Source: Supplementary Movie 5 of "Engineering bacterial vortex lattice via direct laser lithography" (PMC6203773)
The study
The authors put a dense suspension of swimming Bacillus subtilis (strain 1085) in a thin hanging droplet pierced by 3D-printed vertical pillars, and test how the spacing and arrangement of the pillars affect the bacteria's collective motion.

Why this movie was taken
It is a full-resolution close-up of one large square array (9 × 9 pillars, giving 8 × 8 spaces; not all rows are in view) with pillars 70 µm apart, from a set with spacings of 50–90 µm. Pillars are 14 µm wide. Transmitted light, ×10 objective, single panel. There is no fluorescence: the colours are a computed overlay. In each square region between four pillars, the sign of rotation is calculated from the measured flow at each instant: red is clockwise, blue is counterclockwise. Colour shows direction only, not strength. Areas close to pillars are left uncoloured and not analysed. Played at half real speed; camera rate was 30.0–52.7 frames per second depending on the experiment, and no clock or scale bar is seen.

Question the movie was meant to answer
Which way do the bacteria rotate in each space between pillars, how does this compare between neighbouring spaces, and does it change over time?

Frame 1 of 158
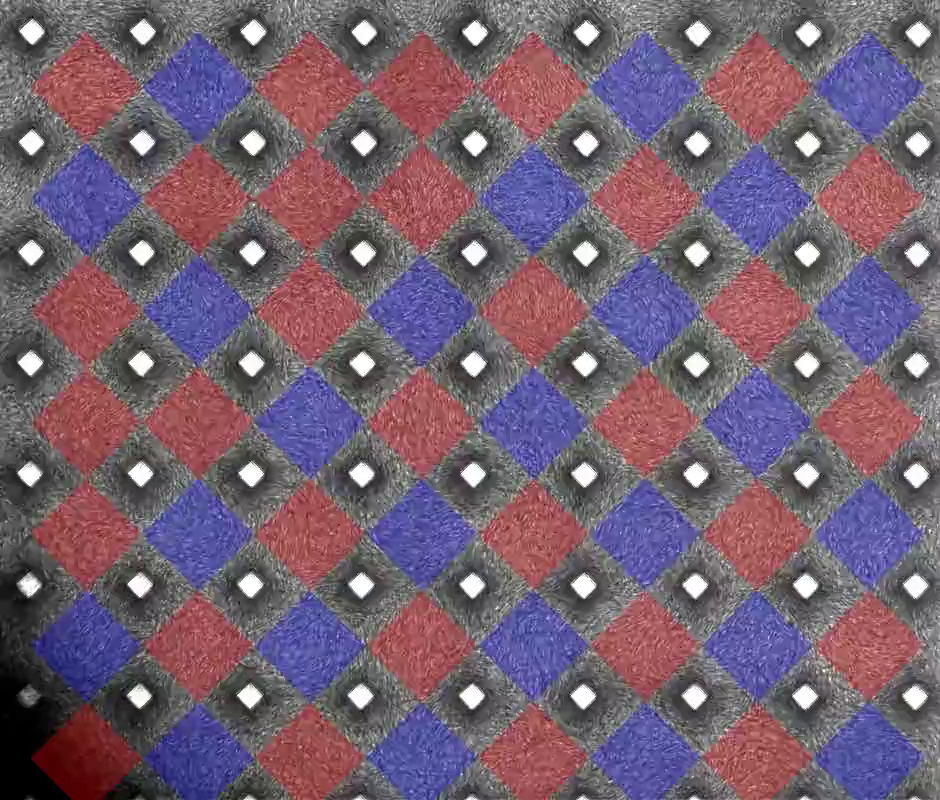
Bacillus subtilis cells are rods a few micrometres long, each pushed along by a bundle of rotating flagella. Packed this densely, they align through collisions and stir the fluid they share, so they swim as coherent streams. In open suspensions such streams are known to curl into short-lived vortices that wander and break up, a state called bacterial turbulence. Here the pillars add fixed obstacles without enclosing the cells, so the experiment asks whether a 70 µm lattice can hold one vortex in each space and coordinate its rotation with its neighbours.

The suspension is already highly ordered. Of the 56 spaces in view, 53 fit a single checkerboard in which adjacent vortices turn in opposite senses. This arrangement lets neighbours move the same way through the gap they share, whereas like-rotating neighbours would shear against each other there. The three exceptions all turn clockwise where the pattern calls for counterclockwise: two lie diagonally adjacent near the top edge, and one is in the left edge column. They are probably local turbulent fluctuations or weak vortices, since the overlay gives only the sign of rotation. One frame cannot show whether the order persists; that depends on whether these misfits heal or spread.

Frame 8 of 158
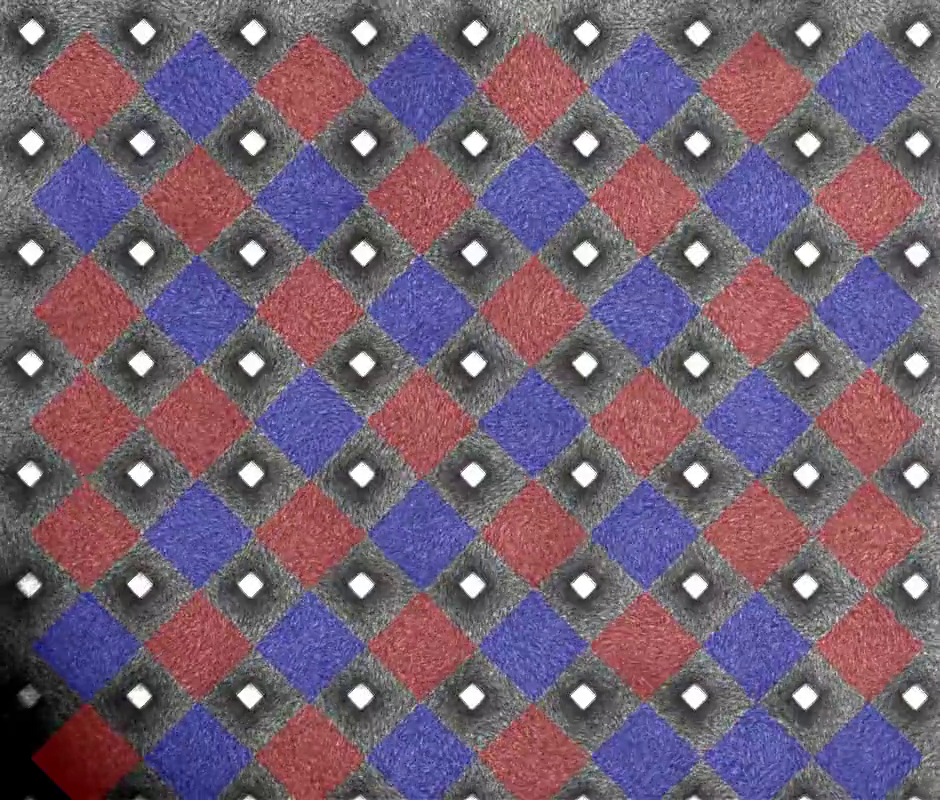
The vortex lattice repairs local errors while new ones appear, so its order is maintained dynamically. Both misfit vortices near the top edge reverse to the counterclockwise sense of the checkerboard, the inner one first and the edge one later. Each is now opposite to all its neighbours, so cells on both sides of a shared gap can swim the same way; that coupling probably pulled them back into line.

Meanwhile, a right-edge vortex turns clockwise early and stays that way, and one in the lowest visible row later turns counterclockwise and holds. The left-edge misfit persists throughout. The lattice therefore again has 53 of 56 spaces in register. A few other spaces flip and promptly return, probably because their net rotation passes near zero.

Two of the three current misfits lie in the outer columns, where vortices have fewer neighbours and border open turbulent suspension, which may make them easier to disrupt. Three cases are too few to establish this.

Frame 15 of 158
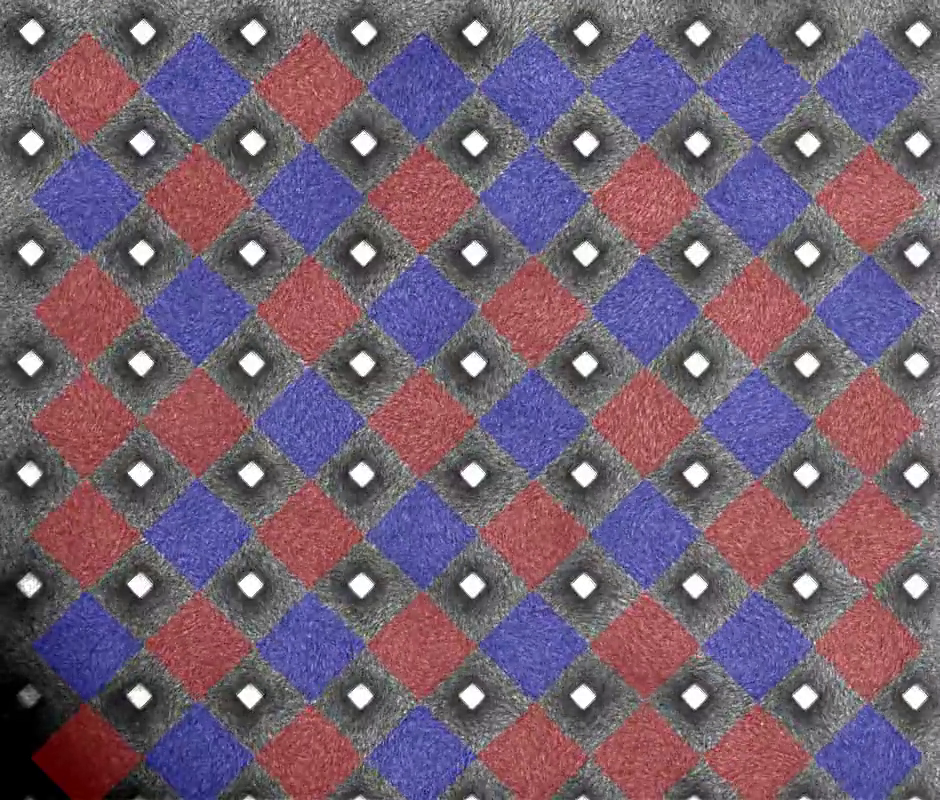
The vortex lattice loses some order at its open border while its core keeps its rotation. In the top row, two clockwise vortices turn counterclockwise in quick succession, leaving five like-rotating neighbours in a line. The one nearer the corner briefly flips back before turning counterclockwise again, so its net rotation is probably near zero. Nothing beyond that row's pillars imposes an opposite rotation, so a turbulent stream from the open suspension may be shearing across these spaces; the overlay cannot show this.

In the lowest visible row the error moves instead of healing. The vortex beside the misfit turns clockwise first, then the misfit also turns clockwise and rejoins the checkerboard, leaving its neighbour out of register. A mismatch between neighbours can thus be passed along.

The left- and right-edge misfits persist, so 51 of 56 spaces are in register. Four of the five misfits now border open suspension, strengthening the earlier suggestion that edge vortices are easier to disrupt.

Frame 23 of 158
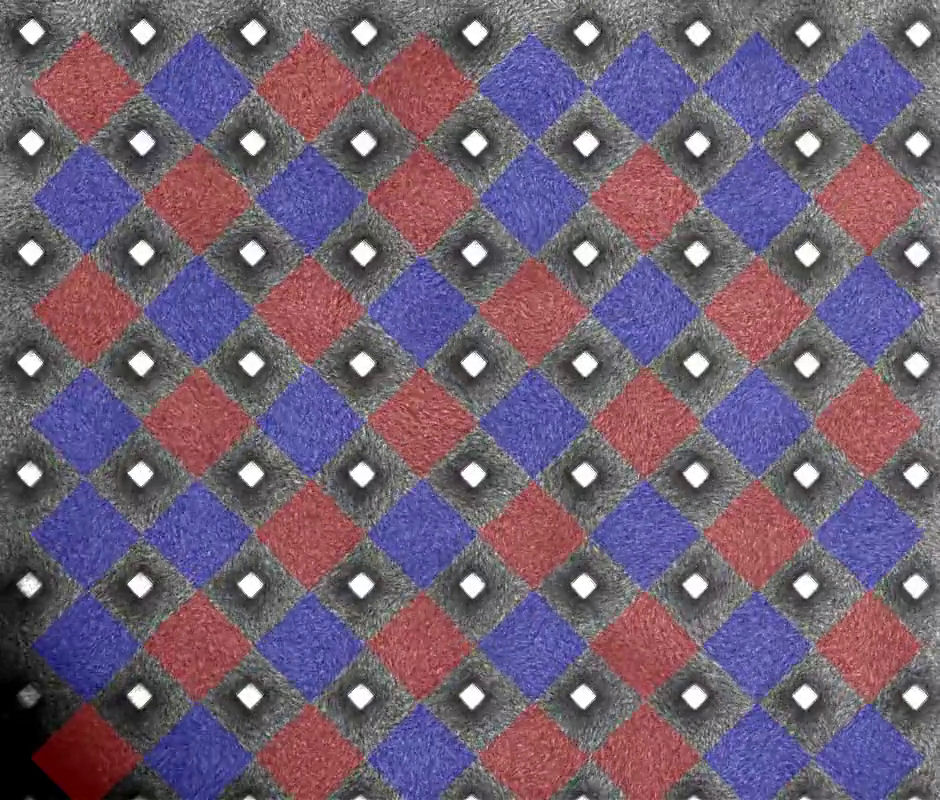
The bacteria keep the vortex lattice locked in its core while its errors move around the border, leaving 50 of 56 spaces in register. Down the left edge column the misfit is handed on: the vortex below it turns counterclockwise first, and a few frames later the misfit itself turns counterclockwise and rejoins the checkerboard. This is the second transfer in which the neighbour flips first, suggesting that a vortex can resolve a like-rotating clash by either partner reversing. The right-edge misfit also heals.

In the top row, one vortex turns clockwise beside a counterclockwise misfit; in the lowest visible row, a vortex turns counterclockwise beside a clockwise one. Each pair now counter-rotates internally but is out of phase with the lattice, so their shared gap is probably low in shear while the clash moves to outer neighbours. Every vortex away from the visible margins keeps its sense, consistent with stabilisation by four counter-rotating neighbours. The lowest visible row has unseen neighbours, so its errors cannot be blamed on open suspension.

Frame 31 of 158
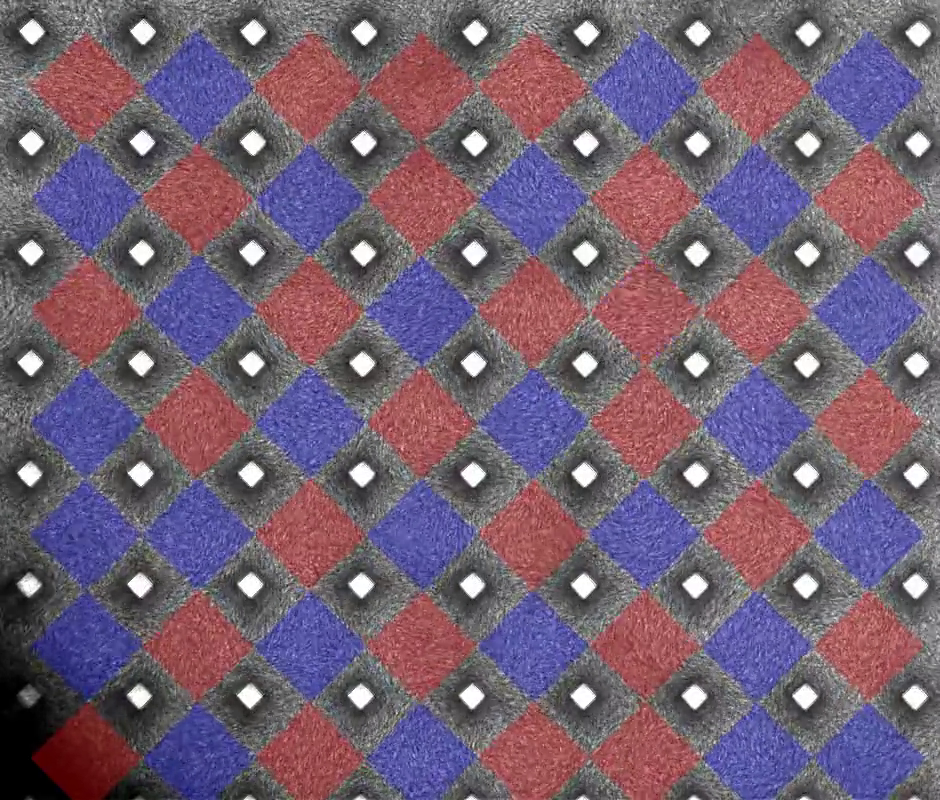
The vortex lattice pulls its top row back into line, then shows a fault in its core, leaving 51 of 56 spaces in register. Two counterclockwise misfits in that row turn clockwise, first the one nearer the corner, then the one farther in, and both hold. This breaks up the line of like-rotating vortices, probably because opposite-turning neighbours drive cells along the shared gaps in the sense the checkerboard requires. The repair leaves one clockwise top-row vortex out of phase with all three neighbours. It persists, as does the left-edge misfit, so coupling does not correct every error at once. The mismatched pair in the lowest visible row also remains.

In the current frame, an interior vortex turns clockwise although all four neighbours do too. Four counter-rotating neighbours therefore do not prevent reversal, as brief interior flips in the first few frames had already hinted, which qualifies the idea of a locked core. The measured circulation of cells in this space is close to zero around now, so a small turbulent fluctuation would be enough to change its sign; whether it lasts will distinguish this from a lasting defect.

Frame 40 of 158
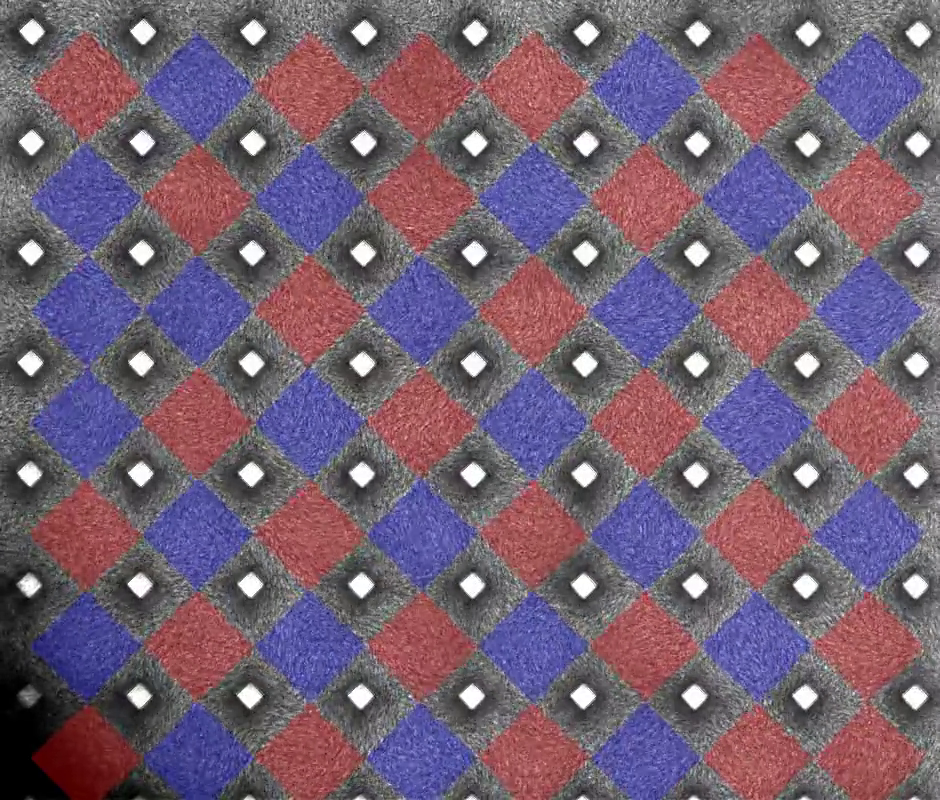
The vortex lattice erases its core fault at once, and its order rises to 53 of 56 spaces in register. The interior vortex that had turned clockwise is counterclockwise again in the very next frame and holds, which fits net rotation crossing zero rather than a lasting defect. Four neighbours driving the shared gaps the other way probably helped steady it.

The error in the lowest visible row is handed outward. The right-edge vortex turns clockwise first, the counterclockwise member of the mismatched pair follows one frame later, and the other member reverses a few frames after that, leaving the error in an outer column.

The left-edge error climbs two spaces in the same way. While the old misfit flickers, the vortex above it turns clockwise at frame 34, and the misfit settles clockwise one frame later. The next vortex up then turns counterclockwise at frame 36, and the middle one recovers at 37. A one-frame return puts the whole column momentarily in register before the upper vortex turns counterclockwise and stays so. In each step the neighbour flips before the misfit recovers, which suits a clash passed across a shared gap, although a stream in the open suspension sweeping along the edge could do the same.

All three remaining misfits, including the persistent top-row one, now border open suspension, strengthening the edge-vulnerability idea.

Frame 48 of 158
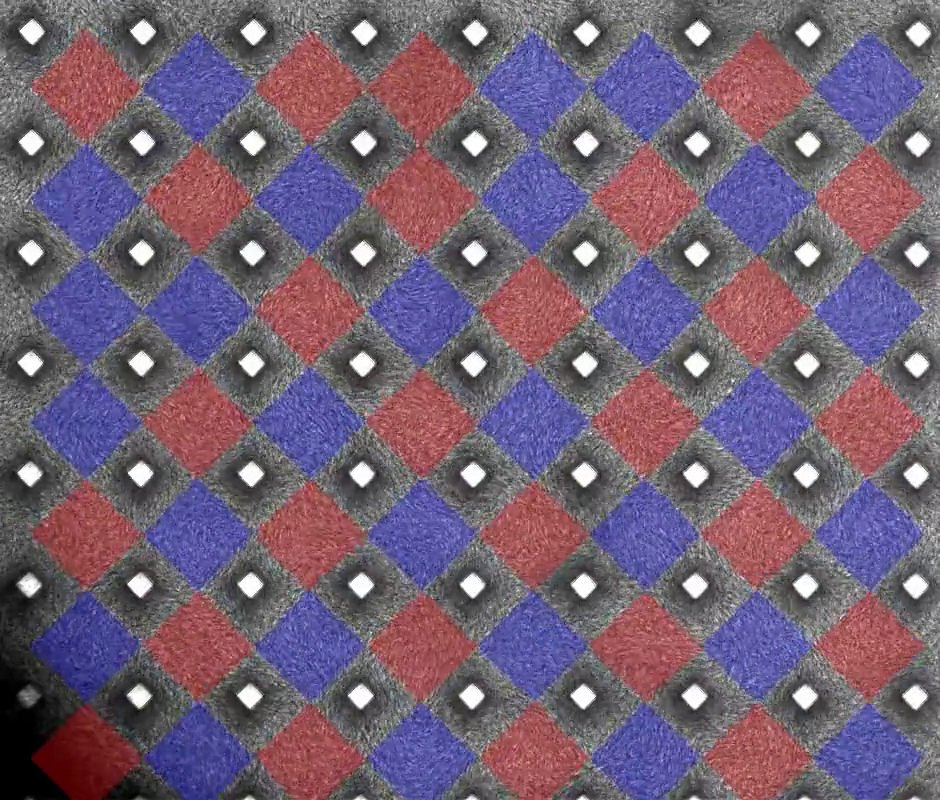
The bacteria keep the lattice at 53 of 56 spaces in register, with every disturbance now confined to vortices bordering open suspension. In the top row, the vortex beside the long-standing clockwise misfit turns counterclockwise at frame 43 and holds. The pair now counter-rotates internally but clashes with its other neighbours. The flip relieves one like-rotating gap but creates two, so coupling through equally strong gaps would not favour it. A push from the turbulent suspension outside, or uneven vortex strength, probably contributed. Earlier hand-offs began this way, but the older misfit has not reversed.

On the right edge, the clockwise misfit in the lowest visible row turns counterclockwise at frame 42 and rejoins the checkerboard. The vortex above it shows the wrong sense in only two isolated frames, 45 and 47, by which time its neighbour had already recovered. These flickers probably mark net rotation near zero; with no overlap between the two errors, they are weak evidence for a hand-off. The left-edge misfit persists, and the interior keeps its rotation.

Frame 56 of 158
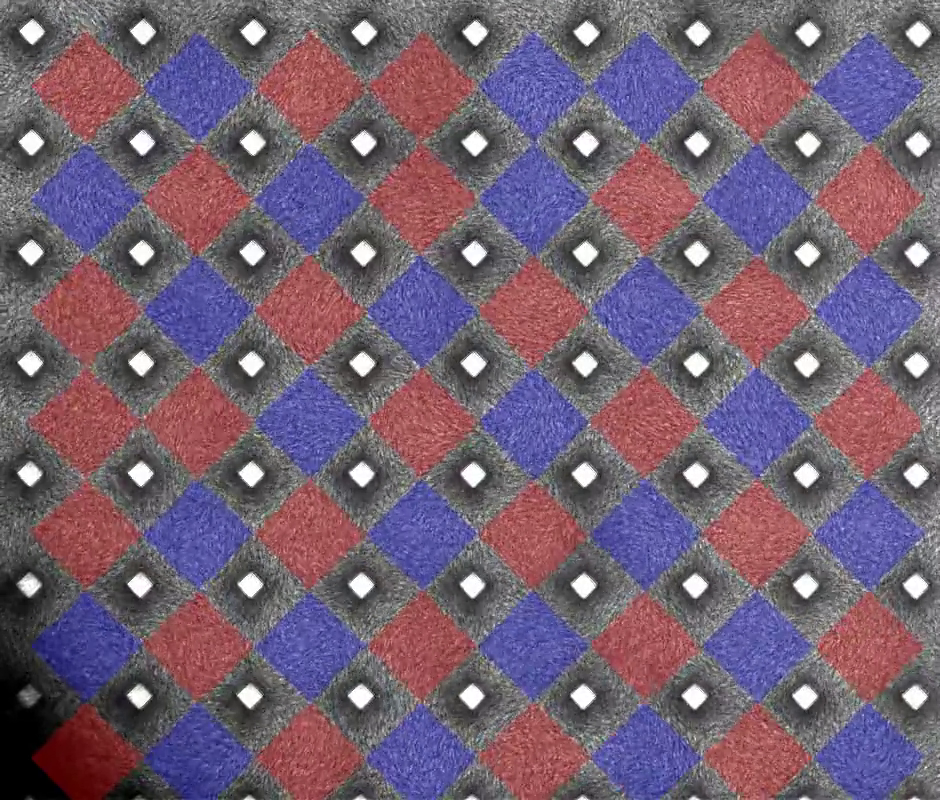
The bacteria shift the left-edge error one space down the column without changing the lattice's overall order, which stays at 53 of 56 spaces in register. The counterclockwise misfit and the vortex below it turn clockwise together, between consecutive frames, and both hold. The first rejoins the checkerboard; the second now clashes with all three neighbours. Earlier hand-offs showed one partner leading, but here no leader can be resolved. The same-sense reversal could be a very rapid hand-off, or a stream in the open suspension driving both spaces at once; sign alone cannot separate these.

The error is now back where it was in the first frame, after occupying the spaces just below and above. It therefore probably wanders, or is repeatedly renewed, at a border site where outside flow competes with neighbour coupling.

The out-of-phase top-row pair persists, so that mismatch can be sustained for a while. The interior keeps its rotation.

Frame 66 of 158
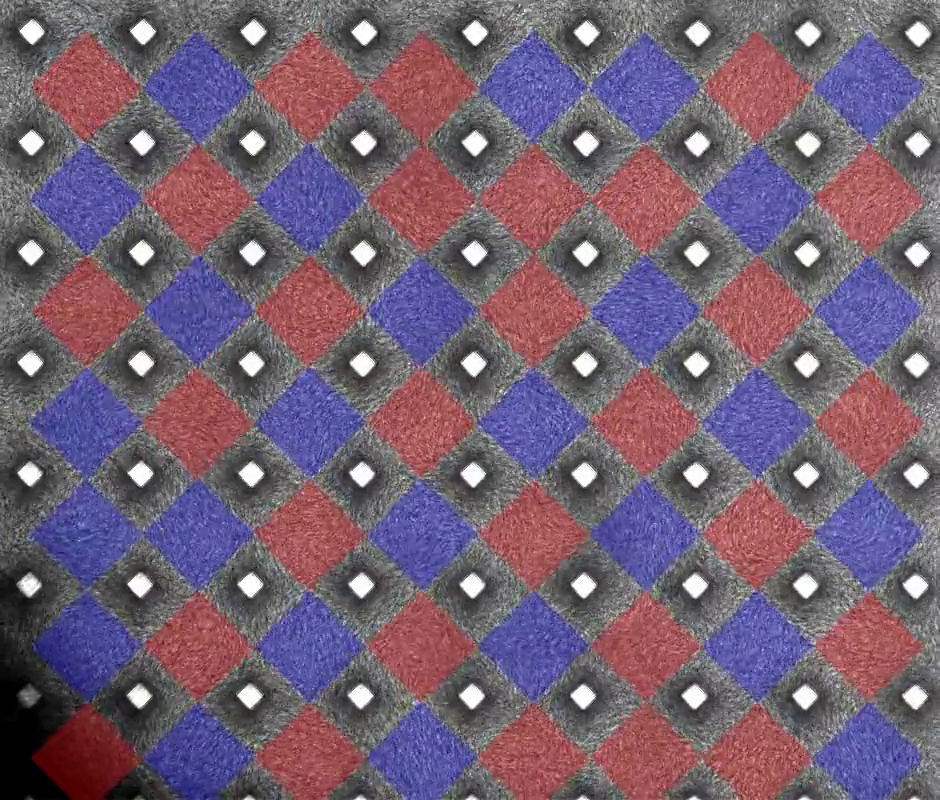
The bacteria let a border mismatch reach into the array, lowering order to 51 of 56 spaces in register. A second-row vortex turns clockwise at frame 59 beneath the counterclockwise member of the top-row pair and stays so except for a one-frame return at 65. The three connected misfits counter-rotate internally, forming a small patch of the opposite checkerboard. This flip relieves one like-rotating gap but creates three, so equal coupling would not favour it. The measured flow shows why it could happen: cells in this space have little net circulation, about a fifth of a typical interior vortex, while those in the misfit above circulate several times faster. The recruited vortex is therefore close to balance rather than firmly reversed.

On the left edge, the clockwise misfit flickers and turns counterclockwise at frame 60; one frame later the vortex below turns counterclockwise, moving the error down to a site it occupied before. Here the misfit leads its neighbour by a single frame, so the usual order is not fixed. Another vortex one column in turns clockwise for only a few frames and recovers among four like-rotating neighbours.

A vortex in the lowest visible row also turns clockwise and stays out of register. Errors lasting many frames are therefore not restricted to open borders, which weakens the earlier edge-only picture.

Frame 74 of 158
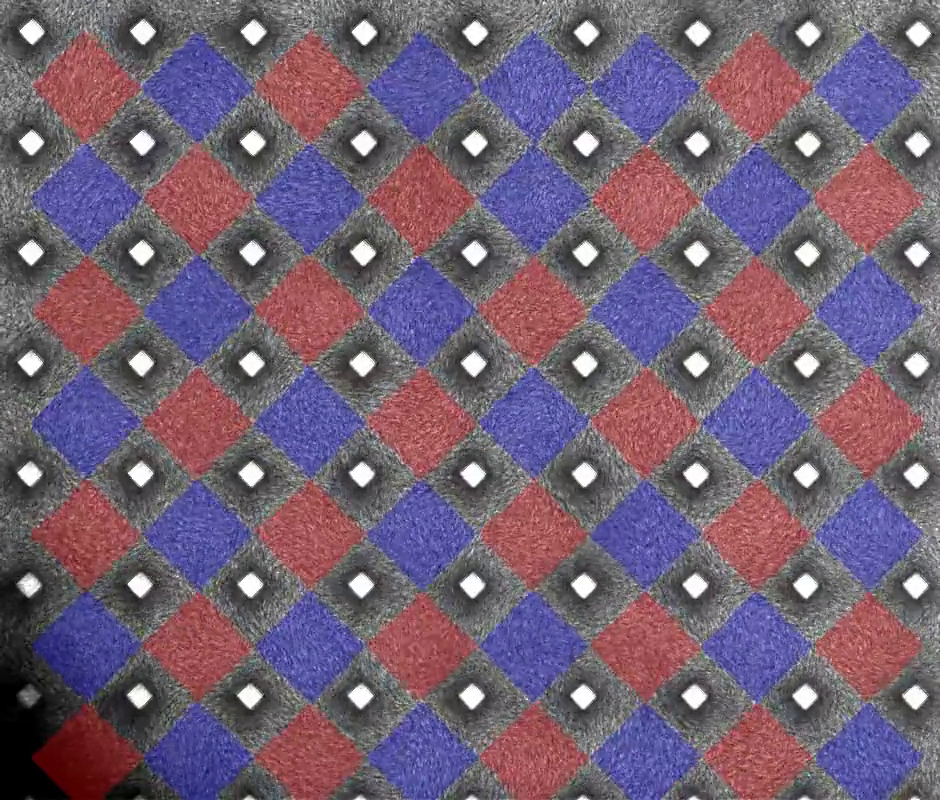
The bacteria bring the lattice to its best register so far, 55 of 56 spaces, by clearing separate faults in turn. The second-row vortex returns to counterclockwise first, so the out-of-phase patch fails to grow inward. It had clashed with its three other neighbours, which probably outweighed the misfit above. The left-edge misfit also turns clockwise at the start and, after one flicker, holds.

In the top row, the long-standing clockwise misfit then turns counterclockwise at frame 69, more than twenty frames after its neighbour reversed. The error has thus ended up one space along, but over such a delay the two reversals may not be causally linked. That neighbour is now the only error, rotating like all three of its neighbours, so coupling should favour its reversal unless outside flow sustains it.

A second-column vortex shows clockwise rotation in two isolated frames among four clockwise neighbours before recovering. The lowest-row misfit flickers, then turns counterclockwise, while its measured circulation passes through zero. It had been out of register for about fifteen frames beside neighbours we cannot see, whereas the second-row fault lasted only about half as long; the survivor again borders open suspension.

